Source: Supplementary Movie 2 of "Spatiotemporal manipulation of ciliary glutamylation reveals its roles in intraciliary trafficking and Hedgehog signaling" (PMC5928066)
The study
The authors build chemically inducible dimerization tools, in which an added small molecule makes two engineered proteins bind each other, to control tubulin modifications inside the primary cilium of living cells, and test what these modifications do there.

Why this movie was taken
It tests a gibberellin-based version of the tool, alongside a rapamycin-based one. NIH3T3 mouse fibroblasts were co-transfected with three constructs and serum-starved for 24 h to induce cilia; 100 µM GA3-AM (a gibberellin analog that makes mGID1 and GAIs bind) is added. Four panels, left to right, same field: 5HT6-mCherry (red, ciliary membrane marker); GAIs-CFP-MAP4m (cyan, the anchor, designed to sit on the ciliary axoneme, the microtubule core of the cilium); Neon-mGID1 (green, the soluble partner without an anchor of its own); merge. No deglutamylase is in these constructs. Images every 30 s for a stated 10.5 min (the file has about 21 frames); no clock is printed and the exact frame of GA3-AM addition is not stated. Scale bar 5 µm.

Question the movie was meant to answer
Does the distribution of Neon-mGID1 in the cell change after GA3-AM is added, and if so, where and how fast?

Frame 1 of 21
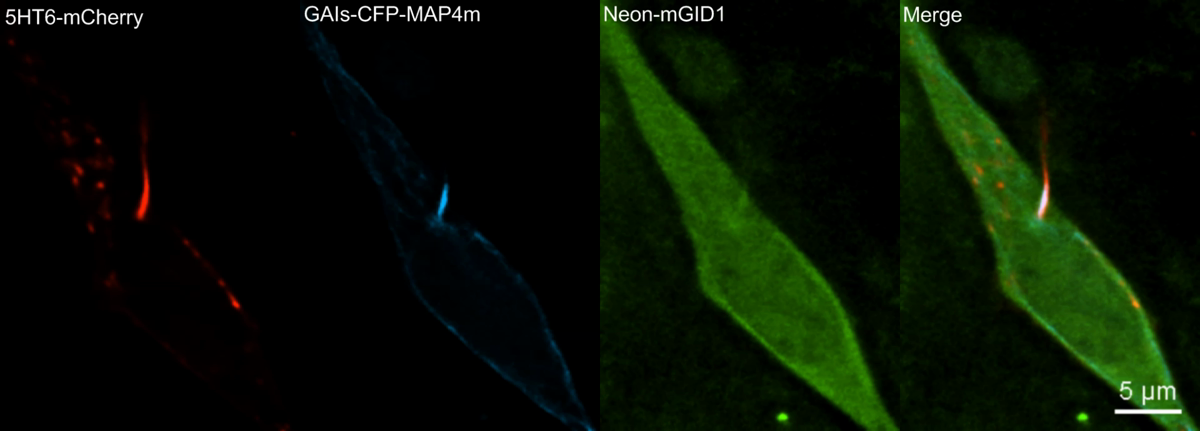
The fibroblast has left the cell cycle under serum starvation and built a primary cilium, a membrane-sheathed microtubule axoneme that senses signals. 5HT6, a receptor that concentrates in cilia, marks its membrane over roughly 9 µm and also sits in cytoplasmic puncta, probably trafficking vesicles. The MAP4m anchor binds microtubules: it is concentrated along about the proximal third of the cilium, with weaker filaments in the cell body and around its edge, so it is not exclusively ciliary and does not visibly reach the tip.

Neon-mGID1 has no anchor and is essentially soluble, filling cytoplasm and nucleus. Esterases should cleave GA3-AM into active GA3, which lets mGID1 grip GAIs. Known work shows soluble proteins of moderate size can diffuse through the ciliary base, so anchored GAIs should trap any mGID1 that enters. The test is whether this happens and how fast; with no deglutamylase, tubulin should not be edited.

For now mGID1 is mostly unbound. A faint streak already overlaps the anchor-rich proximal cilium, with a slight haze at its base. This could be free protein inside the cilium, CFP bleed-through, or early binding, since the time of addition is unknown. The brighter rim may be cytoplasm squeezed around the nucleus, or weak association with anchored GAIs there.

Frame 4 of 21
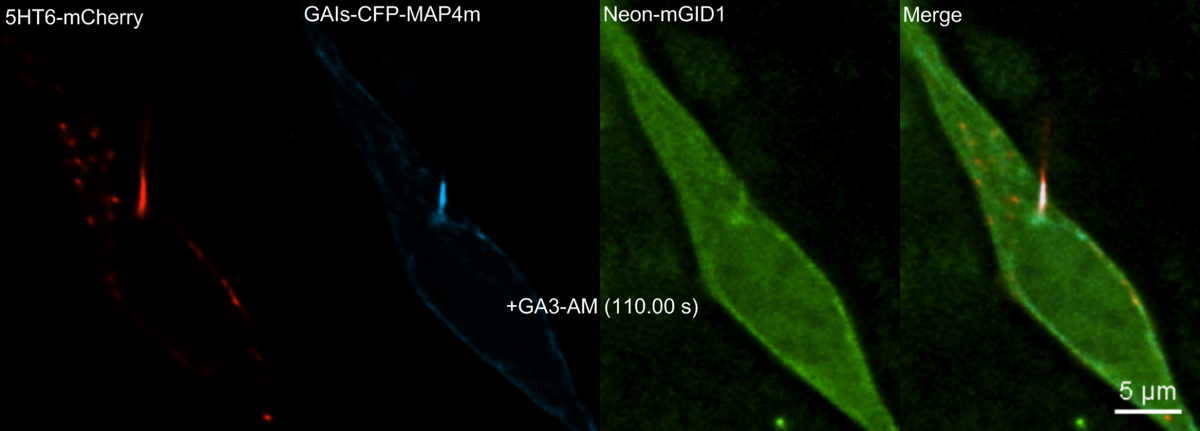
GA3-AM has just reached the cell, and Neon-mGID1 is probably making its first captures, at anchors outside the axoneme. The printed label, "+GA3-AM (110.00 s)", first appears here, so the preceding frames are most likely a baseline. This makes drug-induced binding an unlikely explanation for the faint ciliary streak in frame 1, leaving free protein or CFP bleed-through.

Across that baseline mGID1 stays diffuse. Now, within one 30 s interval, its signal at the ciliary base, where anchor-bearing microtubules converge, rises by about a fifth relative to the nuclear pool. The cytoplasm beside the cilium also begins to show mGID1 in the filament pattern of GAIs-CFP-MAP4m. The anchor itself has not brightened at the base, so added bleed-through is a poor explanation. GA3 released by esterases is probably joining mGID1 to GAIs. Base and cytoplasmic anchors are directly exposed to the soluble pool, whereas mGID1 must pass the ciliary gate to reach axonemal ones.

The evidence is one frame, taken as the sample was disturbed by the addition, so binding remains provisional. mGID1 is still largely soluble, with only a marginal gain along the axoneme (about 1.2 to 1.3 times the nuclear signal).

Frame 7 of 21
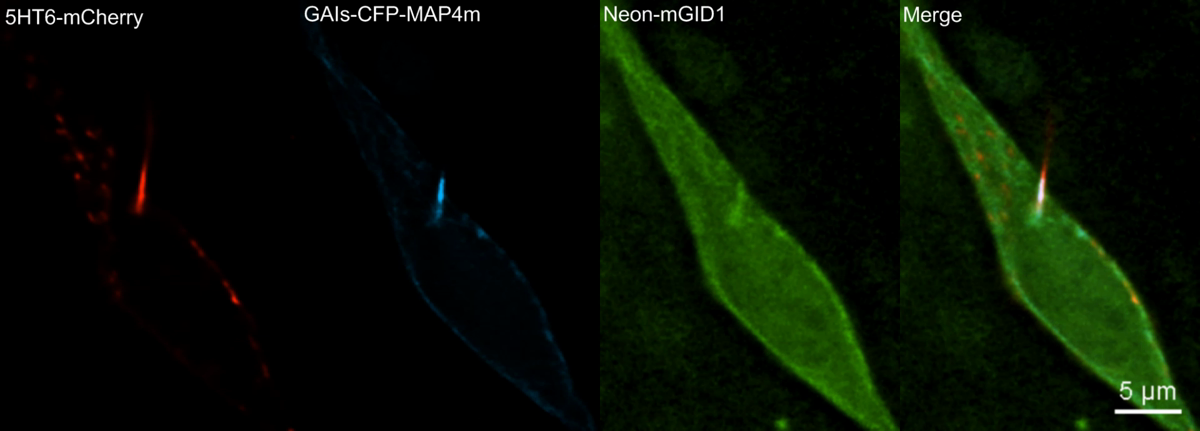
Neon-mGID1 is now leaving the soluble pool and collecting on anchor-bearing microtubules, the pattern expected as esterases release GA3 inside the cell. In the cytoplasm beside the cilium it traces the filaments of GAIs-CFP-MAP4m, with contrast about twice the pre-drug level, and the nuclear rim has become sharper and more beaded where the anchor lies. The anchor has not brightened to match, which argues against bleed-through. These sites are open to cytosolic mGID1, so they can fill without crossing the ciliary gate. They have done so within about 60–90 s of the likely addition, so enough GA3 is already free to support binding.

The basal gain at the cilium has held since the label appeared, so it was not a passing flicker. The anchor-rich proximal axoneme is now following: its mGID1 signal has risen from about 1.3 to 1.5 times the nuclear level, and base and axoneme read as one short streak. This is probably entry and capture, although a faint streak was present before the drug. Most mGID1 still fills cytoplasm and nucleus.

The label is shown for three frames and is gone here, so it marks the addition rather than running time.

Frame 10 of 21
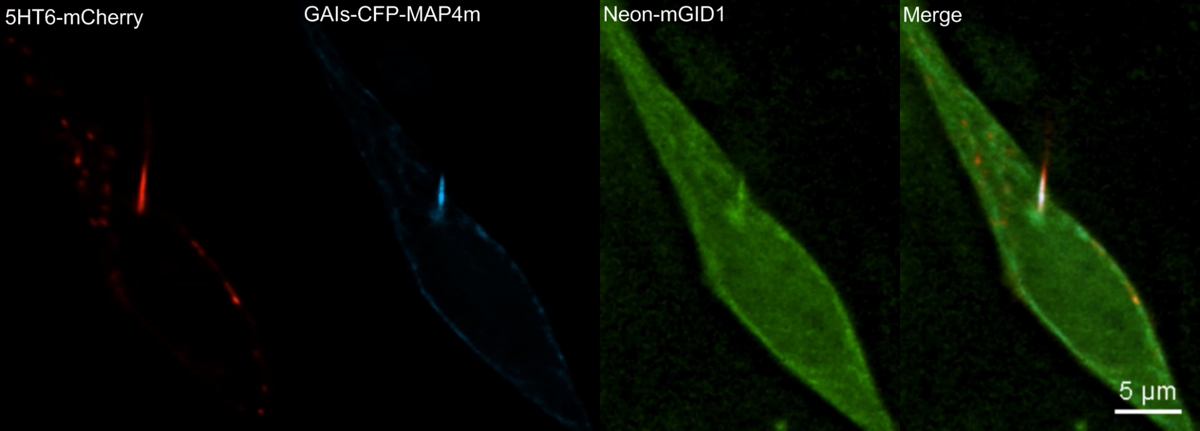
Neon-mGID1 keeps accumulating along the anchor-rich proximal axoneme, while the sites outside the cilium have already levelled off. Over these 90 s its axonemal signal climbs from about 1.5 to 1.75 times the nuclear level, and it brightens in absolute terms while the surrounding cytoplasm dims. GAIs-CFP-MAP4m fades slightly instead of brightening, so bleed-through cannot explain the gain. The distal cilium, marked by 5HT6 but nearly free of anchor, gains no detectable mGID1, as expected if anchor placement sets where the partner can be retained.

The base, perinuclear rim and cytoplasmic filaments persist without clear further gain, probably because anchors bathed in cytosol have reached a binding balance. The axoneme lags them, as expected if mGID1 must first pass the ciliary gate, though a larger number of axonemal anchors would also take longer to fill.

Most mGID1 remains soluble. Nucleus and cytoplasm dim together, and an out-of-focus neighbouring cell dims too, so this is mainly bleaching and does not measure depletion.

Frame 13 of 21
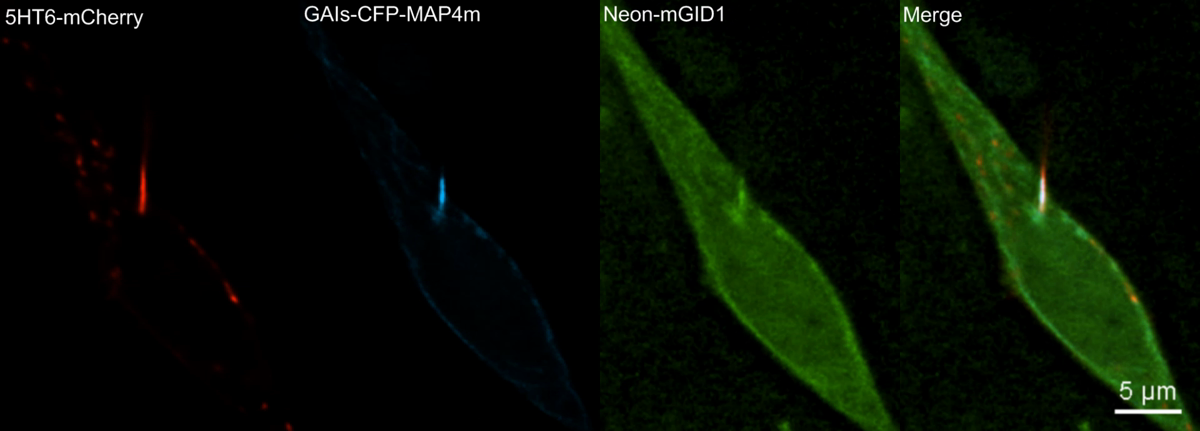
Neon-mGID1 continues to build up on the proximal axoneme, roughly four minutes after the likely addition. Its signal there reaches about 1.9 times the nuclear level, from about 1.75, so recruitment goes on at a slackening pace. GAIs-CFP-MAP4m in the cilium holds steady, so constant bleed-through does not account for the gain. The streak still stops within the anchor zone. The ciliary base, nuclear rim and cytoplasmic filaments keep the contrast they already had, with only variation between frames.

The nucleus remains filled, so most mGID1 is probably still unbound. There are probably too few anchors to deplete a large soluble pool. The slow ciliary phase could reflect restricted entry, continuing GA3 release or gradual filling of a dense array of anchors. Persistence does not show that individual molecules are held, since bound and free mGID1 could be exchanging continuously.

Some 5HT6 puncta in the cytoplasm beside the cilium change position while those along the nuclear edge stay, probably mobile and tethered vesicles respectively.

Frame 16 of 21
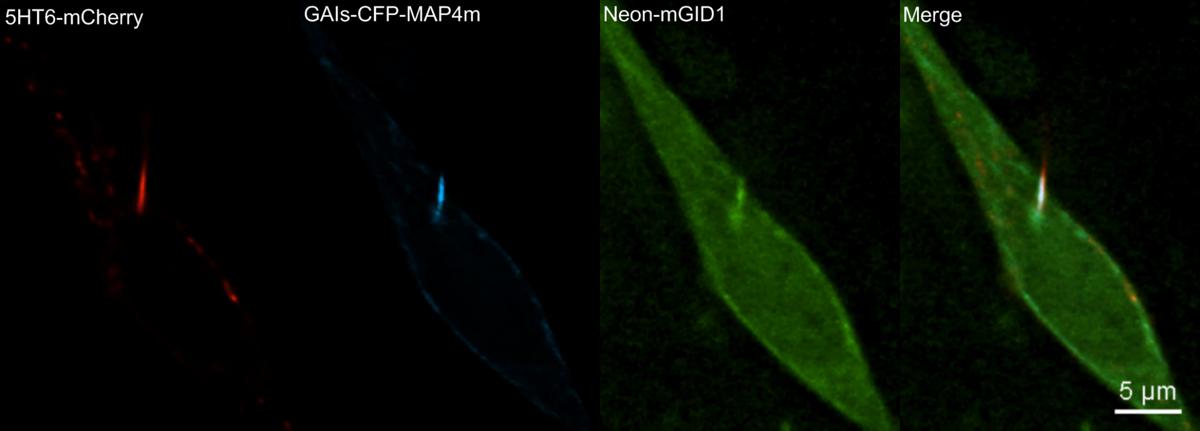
Neon-mGID1 is still gathering on anchored GAIs in the proximal cilium, nearly six minutes after the likely addition. The ciliary streak holds its absolute brightness while the rest of the cell bleaches, so it now stands at about twice the nuclear signal, up from about 1.9. GAIs-CFP-MAP4m there has not brightened, so bleed-through would not explain the gain; the cilium tilts by only a few degrees, and a small change in focus could contribute to differences between frames. mGID1 still does not extend detectably into the distal, 5HT6-marked segment where anchor is scarce.

The rim around the nucleus and the faint filaments show no further gain. They filled within the first minute or two and have been level since, whereas the axoneme has risen throughout. Cytoplasmic anchors are therefore probably near a binding balance while the cilium lags. That delay is expected if the ciliary gate slows entry, but the movie does not separate slow entry from a greater density of anchors to fill.

The cytoplasm and nucleus remain filled, so most mGID1 is still soluble. Cytoplasmic 5HT6 puncta continue to rearrange, consistent with vesicle traffic continuing. The distal cilium's marker is fading, so small length changes could no longer be seen.

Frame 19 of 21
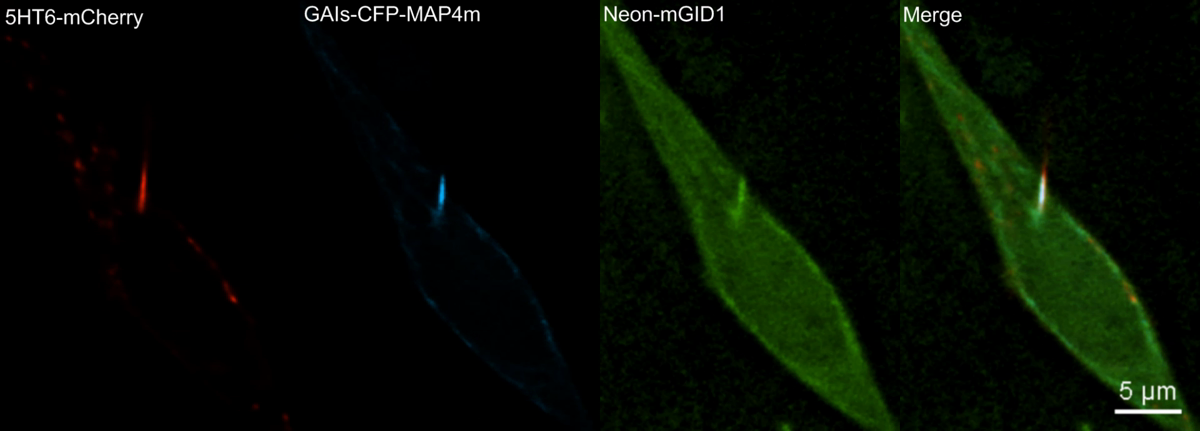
Neon-mGID1 makes a further gain at the anchor-bearing proximal cilium about seven minutes after the likely addition. The axonemal signal reaches roughly 2.25 times the nuclear level, up from about 2, and the streak runs continuously from the basal region into the axoneme. This is consistent with mGID1 entering from the cytoplasm and pausing on anchored GAIs. GAIs-CFP-MAP4m in the axoneme does not brighten over these frames, so neither a better-focused cilium nor CFP bleed-through readily accounts for the gain. It continues the steady rise of the preceding minutes.

The nuclear rim and cytoplasmic filaments show no sustained gain, which fits a near-steady exchange between bound and free mGID1 there. The nucleus and cytoplasm stay filled, so the soluble pool is far from exhausted. The 5HT6-marked distal cilium still lacks detectable mGID1. The proximal cilium keeps its extent, giving no sign that binding destabilises it, while the distal marker has faded too far to judge small changes at the tip.

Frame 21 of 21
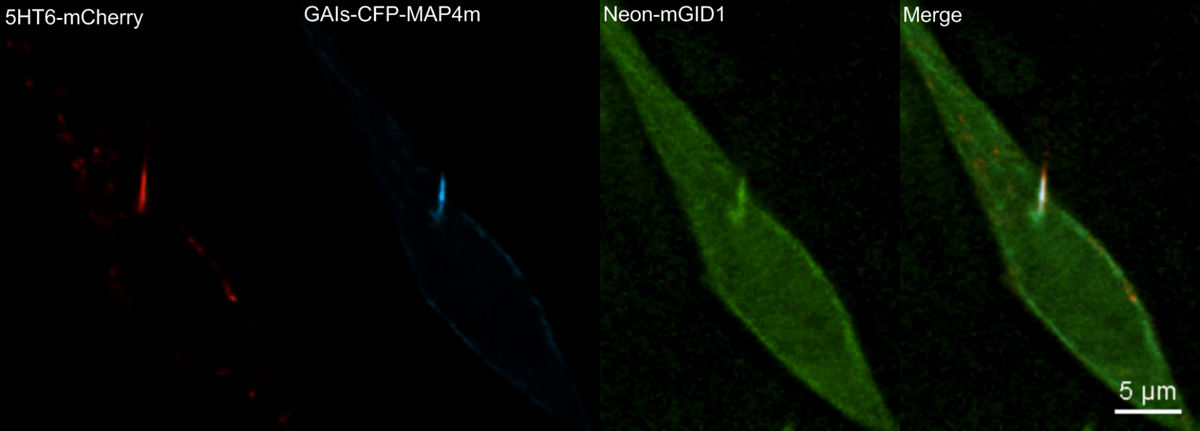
Neon-mGID1 shows no further recruitment over this last minute, a little over eight minutes after the likely GA3-AM addition. Its proximal ciliary streak stays at about 2.3 times the nuclear signal; it looks slightly weaker only in step with the bleaching soluble pool, while GAIs-CFP-MAP4m stays in place. The level reached at frame 19 has therefore been kept, and the cilium may be approaching a plateau, although one minute is too short to prove it.

Across the movie, mGID1 at the proximal axoneme roughly doubles relative to the soluble pool, from about 1.2 to 2.3 times the nuclear signal, and brightens by about a third in absolute terms despite bleaching. The ciliary base, cytoplasmic filaments and nuclear rim filled first, within a minute or two, and then gained little. mGID1 never detectably fills the distal cilium, where anchor is scarce. Because the anchor fades throughout, this fits capture on GAIs rather than CFP bleed-through, which could at most supply part of the faint pre-drug streak. The still-filled cytoplasm and nucleus indicate that much mGID1 remains soluble. The proximal cilium keeps its extent, and cytoplasmic 5HT6 puncta rearrange, suggesting that trafficking continues.

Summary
A serum-starved fibroblast carries a roughly 9 µm cilium marked by 5HT6. GAIs-CFP-MAP4m binds microtubules, concentrating in the proximal third of the axoneme and more weakly on cell-body filaments and the cell edge. Neon-mGID1 has no anchor and fills cytoplasm and nucleus. Cellular esterases are expected to release GA3 from GA3-AM, letting GAIs capture mGID1 that diffuses past.

Before the likely addition (label in frames 4–6), mGID1 is diffuse except for a faint proximal ciliary streak and a slight excess along anchor. It then gathers in two phases. At frame 4 it rises abruptly at the ciliary base and begins to trace cytoplasmic filaments; these sites and the nuclear rim are nearly level by frame 7 (about 1–1.5 min). The proximal axoneme fills more slowly, from about 1.2 times the nuclear signal before the drug to 1.5 at frame 7, 1.9 at frame 13 and 2.3 at frames 19–21 (about 8 min). Much mGID1 stays soluble, and the distal cilium gains none detectably. The cilium's projected length falls from about 9 to 8 µm, mostly by frame 10, which a change in tilt and the fading marker can explain.

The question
Yes. After GA3-AM, Neon-mGID1 redistributes to where the anchor lies: the proximal axoneme, the ciliary base, and cytoplasmic filaments and nuclear rim. Sites open to the cytosol respond within one or two 30 s intervals. The axoneme reaches half its final gain about 3 min after the likely addition when corrected for bleaching, sooner (about 1.5 min) if uncorrected, and levels off only in the last minute or so. Frames 3, 4, 10 and 19 show this best. GAIs-CFP-MAP4m fades throughout, so bleed-through cannot produce the rise. Limits: a streak predates the drug, the cilium shifts by about half a micrometre early on, addition time is known only to within a frame or so, and there is one cell without a vehicle control. The study gives about 98 s for half-maximal rapamycin recruitment to the axoneme; the 1.5–3 min here is similar or somewhat slower, but one cell cannot rank the systems.

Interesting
1. Cytoplasmic and basal anchors fill before the axoneme. A ciliary gate that slows entry would do this, but so would a denser array of axonemal anchors. In the companion rapamycin movie of the CCP5 enzyme, cytoplasmic sites also fill within about one interval and the cilium follows over minutes. The order is clear, its cause uncertain. Compare partners of different size, and photobleach mGID1 in the cilium before adding drug to measure entry directly.

2. The anchor also decorates cell-body microtubules, and mGID1 gathers there too: its pattern comes to match the anchor's within a minute, and does not match 5HT6 in the same cytoplasm. An enzyme carried by mGID1 might therefore edit tubulin outside the cilium. Recruitment there is fairly certain; the consequence is untested. Compare with vehicle and a binding-deficient GAIs, then stain tubulin modifications after recruiting an enzyme.

3. The anchor occupies only the proximal third of the 5HT6-marked cilium. The distal axoneme may have fewer accessible microtubules, since primary cilia change from doublets to singlets along their length (PMC7970040), or little anchor may enter; tilt out of focus could contribute. The pattern is clear, its cause uncertain. Test with z-stacks, acetylated-tubulin staining and photobleaching of the anchor.

